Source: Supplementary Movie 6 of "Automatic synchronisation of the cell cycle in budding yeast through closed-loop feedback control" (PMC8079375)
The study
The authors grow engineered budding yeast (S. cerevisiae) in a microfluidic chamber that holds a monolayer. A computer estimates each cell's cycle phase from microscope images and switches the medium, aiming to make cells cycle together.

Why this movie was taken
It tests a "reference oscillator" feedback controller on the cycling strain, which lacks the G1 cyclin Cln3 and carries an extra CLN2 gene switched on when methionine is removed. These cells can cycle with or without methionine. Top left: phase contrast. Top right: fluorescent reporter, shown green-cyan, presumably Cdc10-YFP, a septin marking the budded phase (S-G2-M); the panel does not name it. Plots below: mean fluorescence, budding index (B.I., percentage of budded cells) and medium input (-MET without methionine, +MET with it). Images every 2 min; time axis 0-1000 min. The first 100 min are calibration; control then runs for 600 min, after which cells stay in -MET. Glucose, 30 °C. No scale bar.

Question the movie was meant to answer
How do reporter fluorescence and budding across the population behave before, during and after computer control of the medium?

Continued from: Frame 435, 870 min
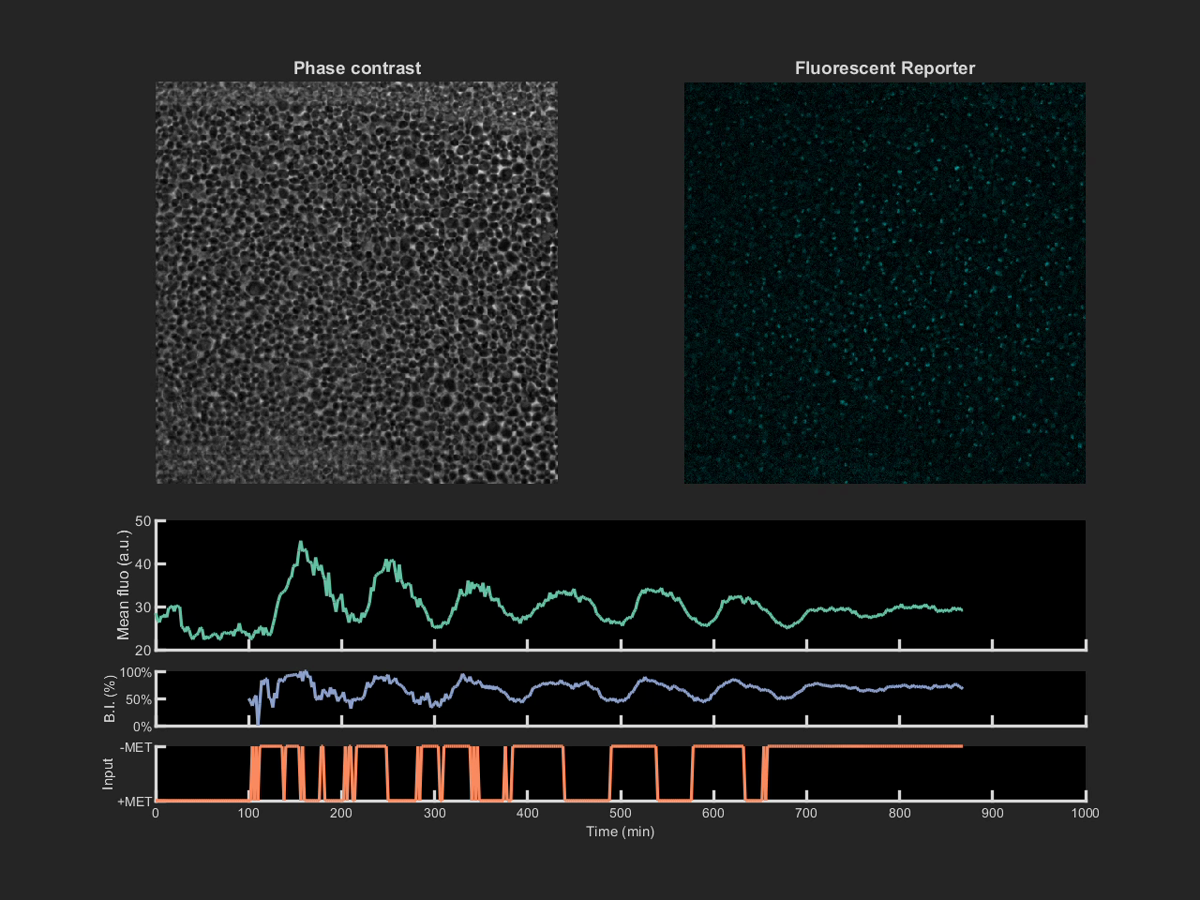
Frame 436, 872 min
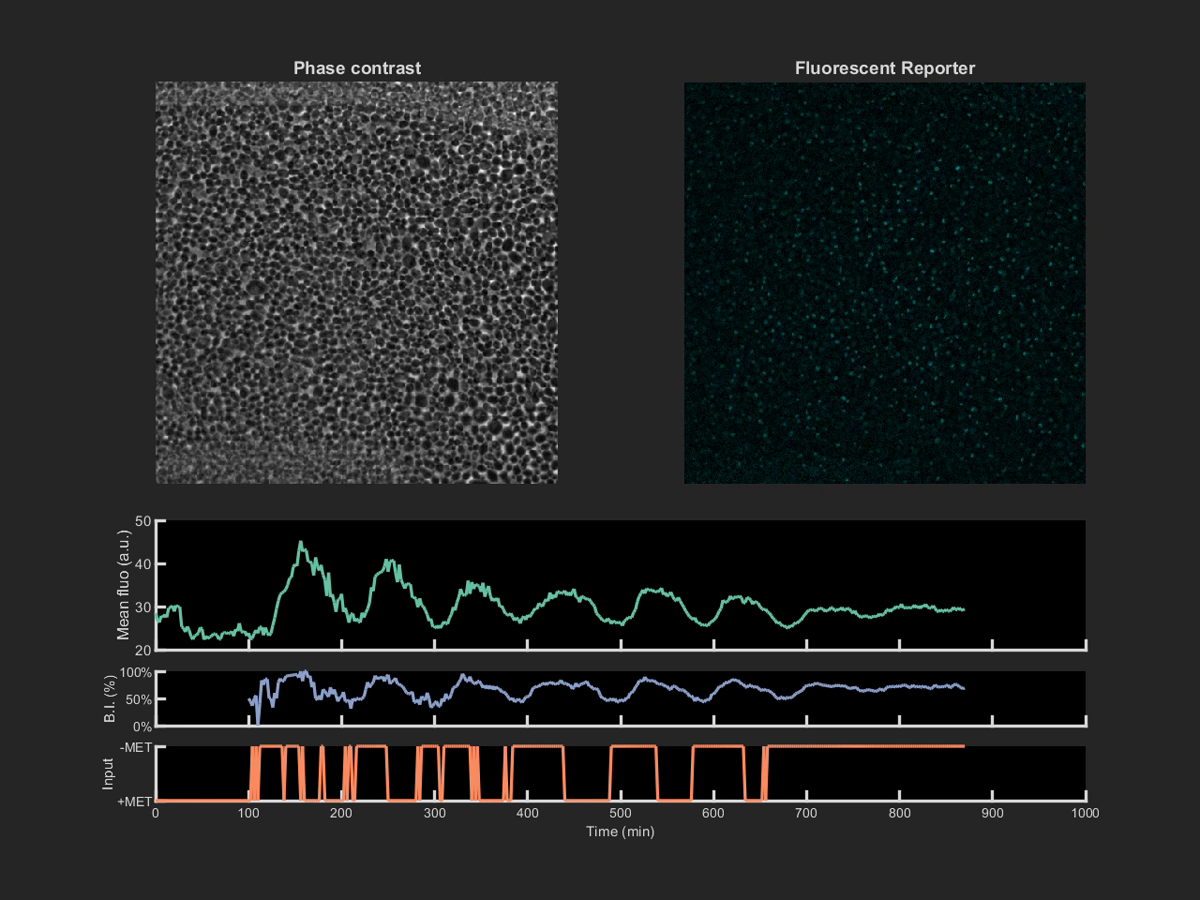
The cells did not visibly change state in these two minutes: the same large cells keep their neighbours throughout the sheet, and no region loses its septin puncta, if this is Cdc10. The puncta look dimmer, but mean reporter holds near 29, so this is probably a display or focus effect and not ring disassembly.

The budding index stays near 70%, leaving the slight dip from the mid 70s unresolved. A few more divisions than new buds could explain it, but so could scoring error where cells along two margins look blurred, probably crowded out of the focal plane. With methionine still absent, induced Cln2 presumably keeps carrying newborn cells through Start at scattered times. The dip is much shallower than the troughs under control, so it does not show that shared timing has returned.

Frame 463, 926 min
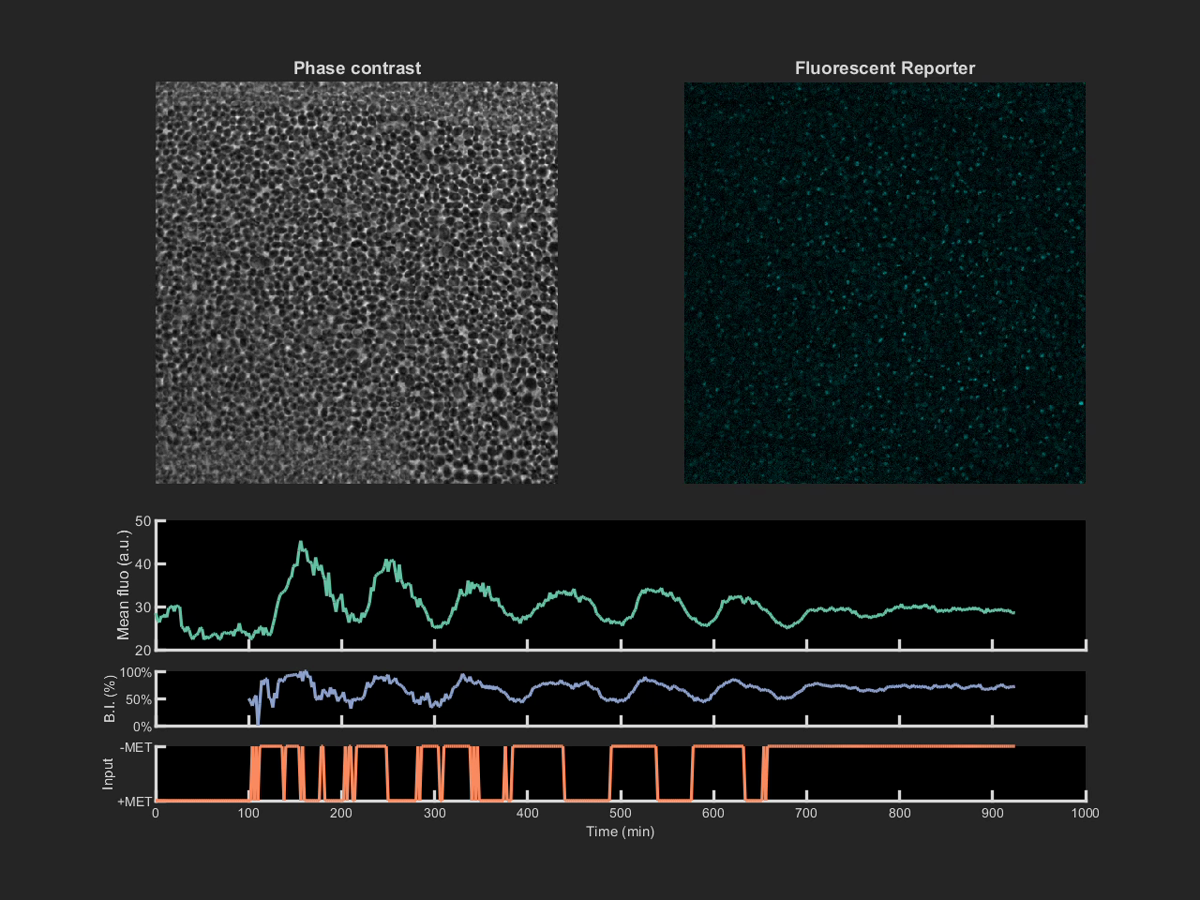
The population now looks desynchronised: cells probably keep cycling, but enter and leave the budded phase at nearly equal rates. A surviving 90 min rhythm should have produced a budding peak near 900 min. Instead the index wavers between about 70% and the mid 70s, ending near 72%, so the slip at 870 min was scatter and not the start of a trough.

With methionine still absent, steady Cln2 probably lets each newborn cell pass Start on its own schedule. Unequal mother and daughter G1 lengths would keep phases mixed, as the scattered septin puncta suggest, if this is Cdc10.

Mean reporter drifts from about 29.5 to just under 29 without a matching fall in budding, a change no larger than its recent scatter, so it does not show ring loss. The sheet keeps creeping toward the looser corner at several cell widths an hour, with small, tightly packed cells following and most remaining large cells now gathered there. That fits continued growth, and earlier Start at smaller size under Cln2 could contribute, though displacement alone could explain it.

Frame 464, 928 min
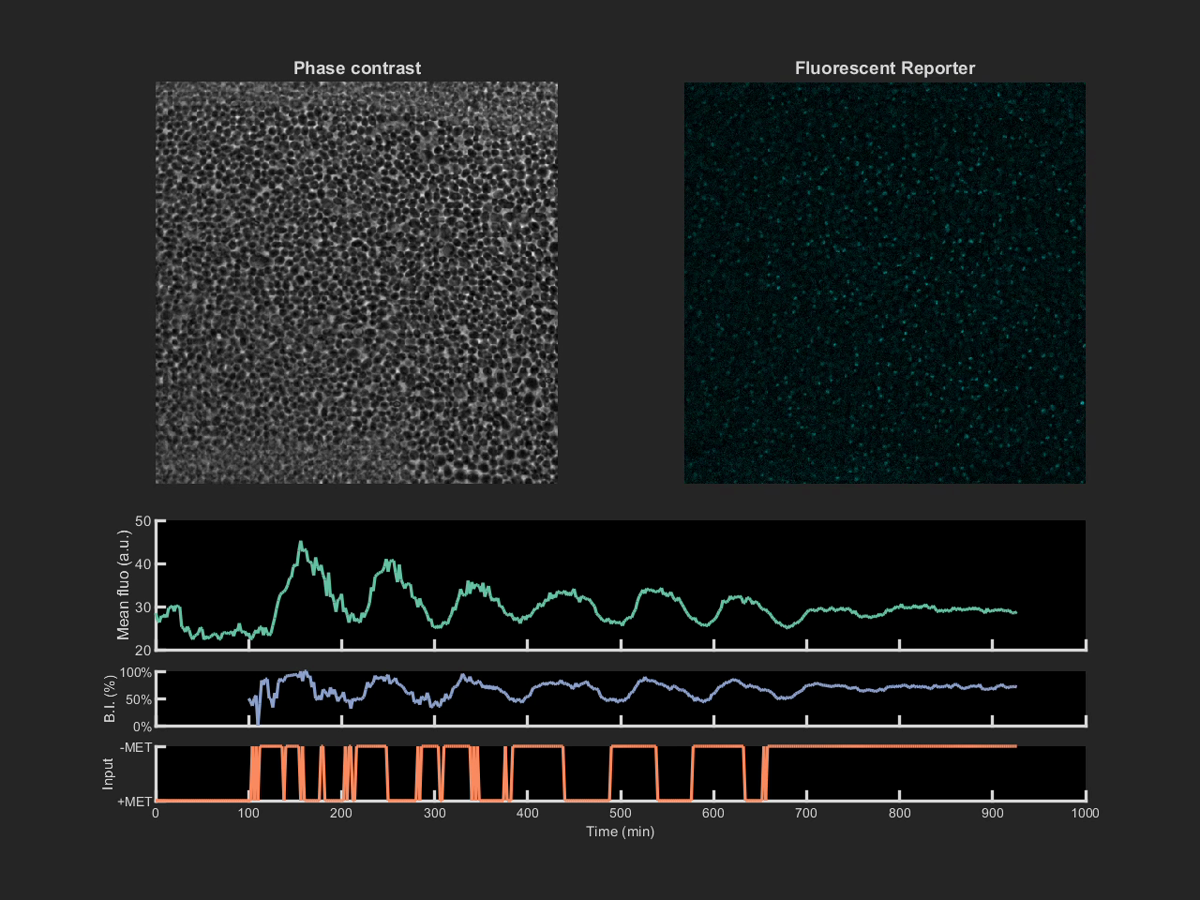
The cells did not visibly change state in these two minutes: they keep the same neighbours and packing across the sheet, and the large cells in the corner hold their places. The phase image is slightly darker throughout without any cell changing shape, so this is probably display scaling and not a loss of health. Reporter puncta, septin rings if this is Cdc10, stay scattered with no region emptying.

Mean reporter holds just under 29 and the budding index near 72%, so the population remains on its flat, mixed-phase plateau more than 225 minutes after control ended. Methionine is still absent, and steady Cln2 probably keeps feeding newborn cells through Start about as fast as others divide. A flat average alone could also come from cells stalled with buds, but the sheet's rearrangement up to 926 min makes continued, unsynchronised cycling likelier.

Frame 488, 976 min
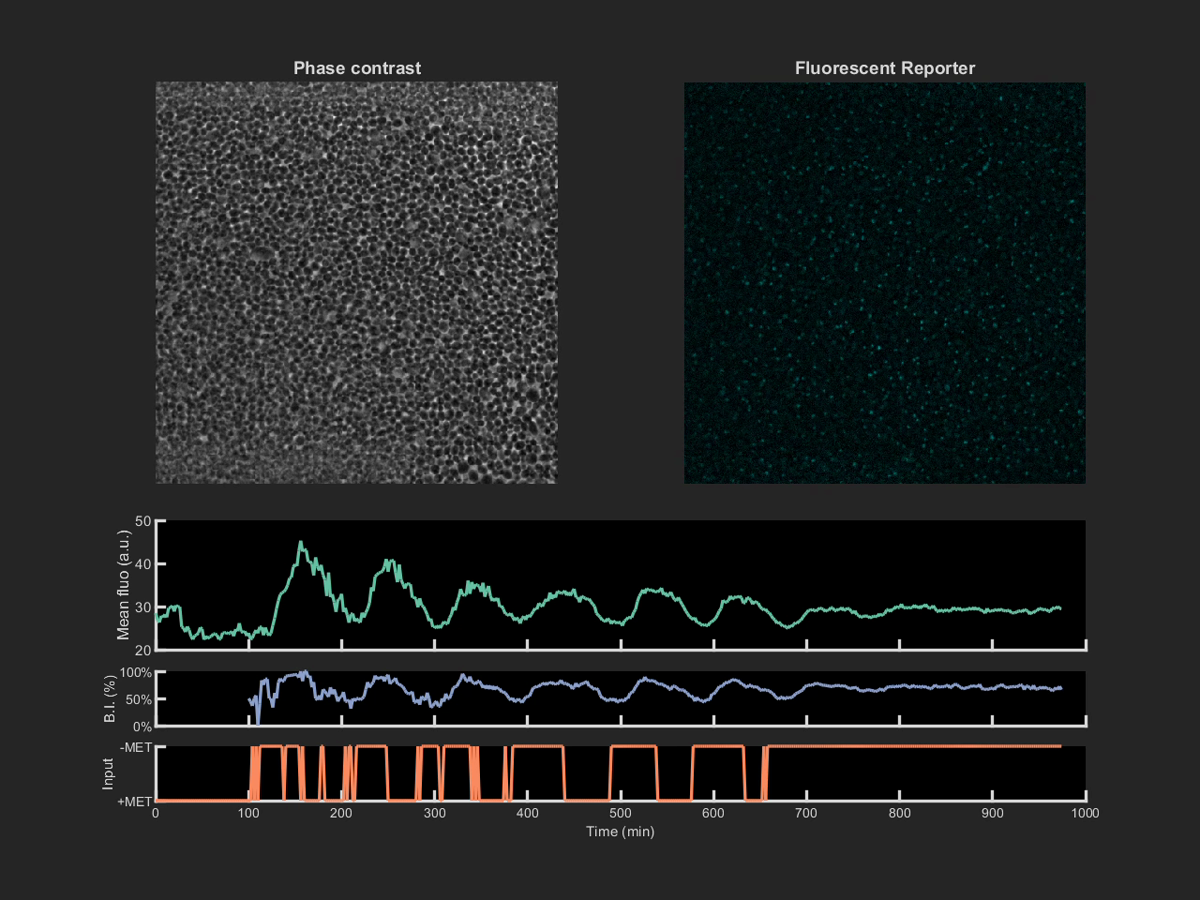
The population stays desynchronised, with no shared wave in budding. A surviving 90 min rhythm would have given a trough near 950 min followed by recovery, yet the budding index only eases slowly, from about 75% near 930 min to about 70%. About 275 minutes, or three cycles, have now passed since control ended. With methionine absent, steady Cln2 probably lets each newborn cell pass Start on its own schedule, and nothing holds early cells back for late ones.

Mean reporter edges from just under 29 back to about 29.5-30, within its usual scatter, so it does not follow the small fall in budding. Septin puncta, if this is Cdc10, remain scattered throughout.

The sheet is settling. Its drift toward the looser corner falls to about a third of its speed around 900 min, although more large cells have been carried out of view and smaller ones occupy much of the corner. Crowding may be slowing growth, or the packed sheet may simply be jammed, with cells pushed out of focus instead of sideways; the movie cannot separate these.

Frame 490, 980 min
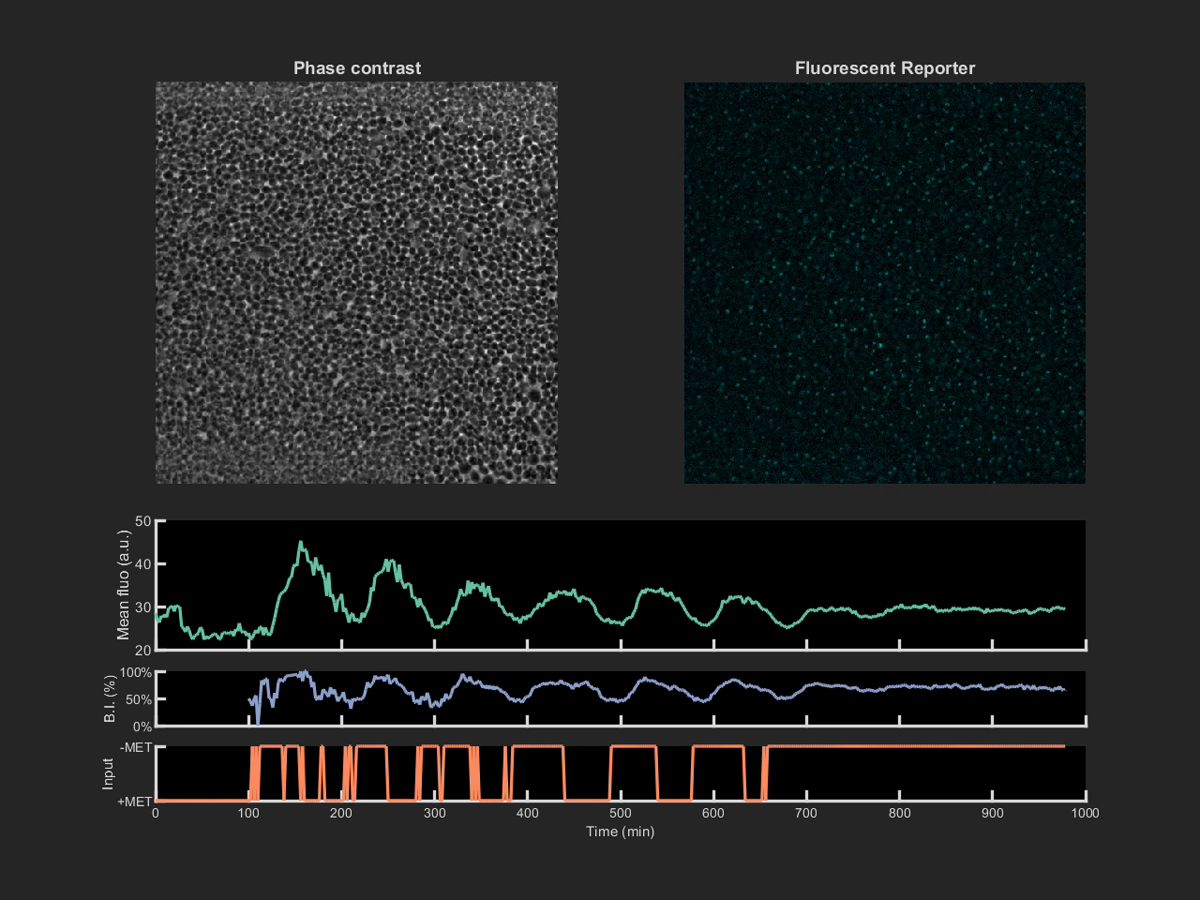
The cells did not visibly change state in these four minutes: they keep the same neighbours and packing, and the few large cells left in the corner hold their places. Septin puncta, if this is Cdc10, look slightly brighter throughout the sheet, but mean reporter stays near 29.5, so this is probably display scaling and not new ring assembly.

The population remains mixed in phase, with the budding index now just under 70%. A surviving 90 min rhythm would be rising toward a peak near 990 min, yet the index continues the slow decline under way since about 930 min. With methionine still absent, steady Cln2 probably keeps sending newborn cells through Start, though perhaps not quite as fast as others divide. The same medium accompanied clear budding waves when alternated with methionine, so sustaining synchrony probably depends on the timing of CLN2 induction and repression, not on induction alone; the larger, more crowded population could also contribute to the difference.

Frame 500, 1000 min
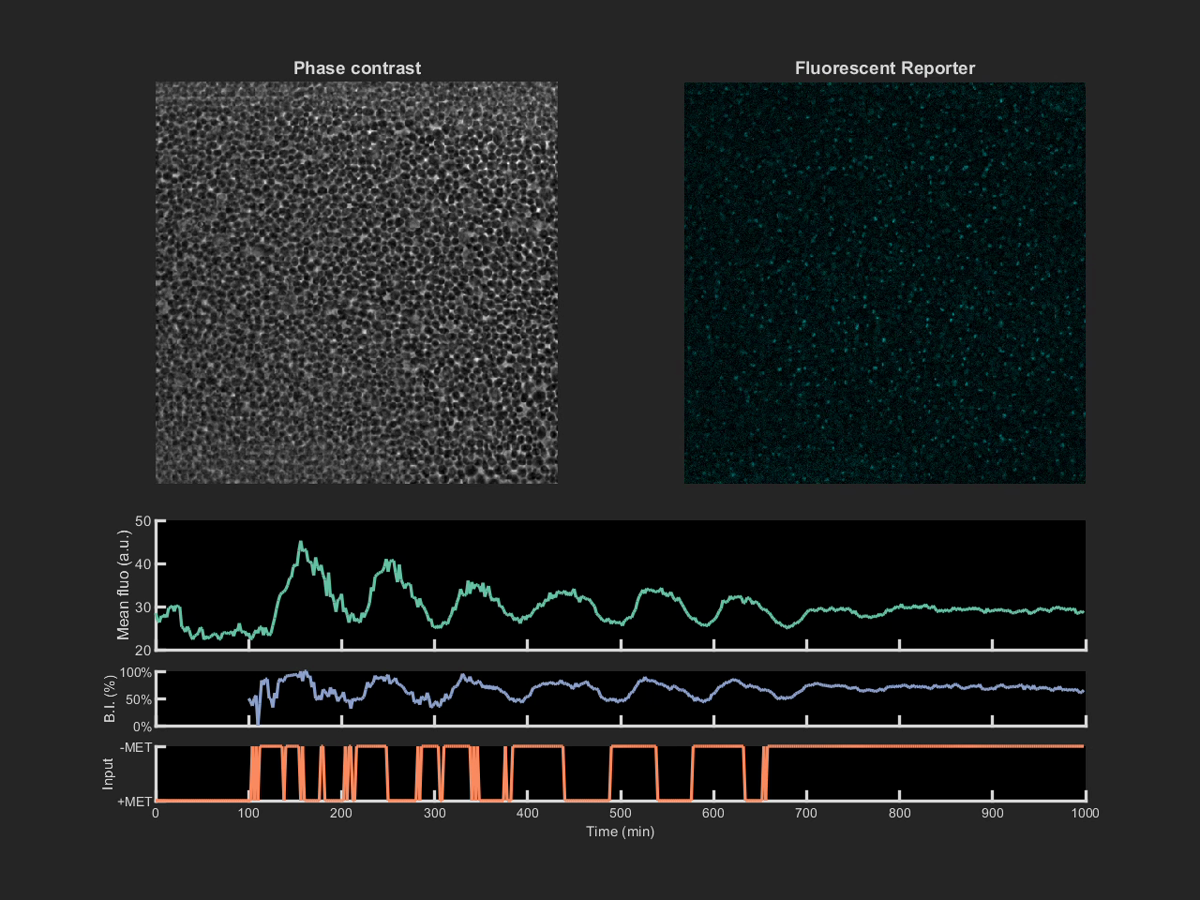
The population ends desynchronised, with slightly fewer cells budded than before. Over 20 minutes the budding index eases from just under 70% to about 64%, its lowest since the shallow trough near 775 min, while mean reporter slips from about 29.5 to 29. This extends a gradual decline from about 75% near 930 min. It falls where a surviving 90 min rhythm should have peaked, so it is unlikely to be the old wave returning. The sheet, now full, barely moves, so crowding may be slowing growth and lengthening G1; blurred cells may also be scored as unbudded. Septin puncta, if this is Cdc10, remain scattered.

Across the movie, budding rose and fell about every 95 min under control, then flattened within roughly two cycles of steady methionine absence. The cells' own cycles therefore did not maintain synchrony; repeated alternation of CLN2 induction and repression probably did, though rising cell number and crowding changed too.

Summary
Budding yeast commit to division at Start, late in G1, when G1 cyclins trigger budding and DNA replication. These cells lack Cln3 but can still cycle; withdrawing methionine induces extra CLN2, which probably advances cells already in G1 and does little to budded ones. During calibration (0-100 min), scattered founders grew slowly in methionine and many lone cells stayed round. Under control, reporter and budding then rose and fell together in six waves, with peaks near 157, 250, 335-345, 445, 530 and 625 min, typically starting about 8-25 min after withdrawal became sustained. Budding began to fall around or before methionine's return, so the falls probably reflect budded cells dividing and dismantling their septin rings; repression then probably held newborn cells longer in G1. Methionine stayed out from about 657 min, before control ended at 700. The seventh wave flattened, a shallow trough appeared near 775 min, and by about 870 min the population looked desynchronised. Meanwhile proliferation filled the chamber with a packed sheet, whose movement slowed after about 940 min.

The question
The movie answers this largely. Before control, mean reporter fell from about 30 to 23 without regular waves; budding index was not plotted, so that comparison is missing. During control, both measures oscillated about every 94 min, budding between about 45% and 85-95%, and septin puncta per cell area rose and fell with them, so synchrony was real but partial (323 min frame and the traces at 749 min). Afterwards, reporter settled near 29-30 and budding mostly within 65-78%, ending near 64% (872 and 1000 min frames). The paper's companion movie, with constant methionine, shows no such rhythm: budding wavers mostly between 55% and 77%, so the later waves need switching. The first wave is less certain, because founders there also began budding at about 118-150 min. The cause of the final loss is uncertain too: flattening began under control, when methionine was already left out, and the authors' supplement says crowding degrades the image segmentation used to estimate phase and so weakens the controller.

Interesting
A lineage in the lower cluster grew a long projection from about 228 min, and pointed buds were rare later. Excess Cln2 may prolong tip growth, or a G2/M delay may let polar growth continue (PMC2291192). I am moderately sure of the change, unsure of the cause. Actin imaging under constant and pulsed induction, with and without SWE1, would test it.

Several waves began rising within about 15 min of withdrawal, no later than the 17 min lag reported for the MET3 promoter (PMC2194624). The first buds of each wave may therefore run on the cells' own cyclins, while induced Cln2 gathers the stragglers. I am fairly confident of the timing, less of the explanation, because the promoter and device may differ; tracking Whi5 exit in single cells given one pulse at different phases would test it.

After about 940 min the sheet's drift fell to about a third while budding slid from about 75% to 64%. Crowding may lengthen G1, or the sheet may jam and blur. Confidence is low; measuring growth and budding in tracked cells at constant density would separate these.

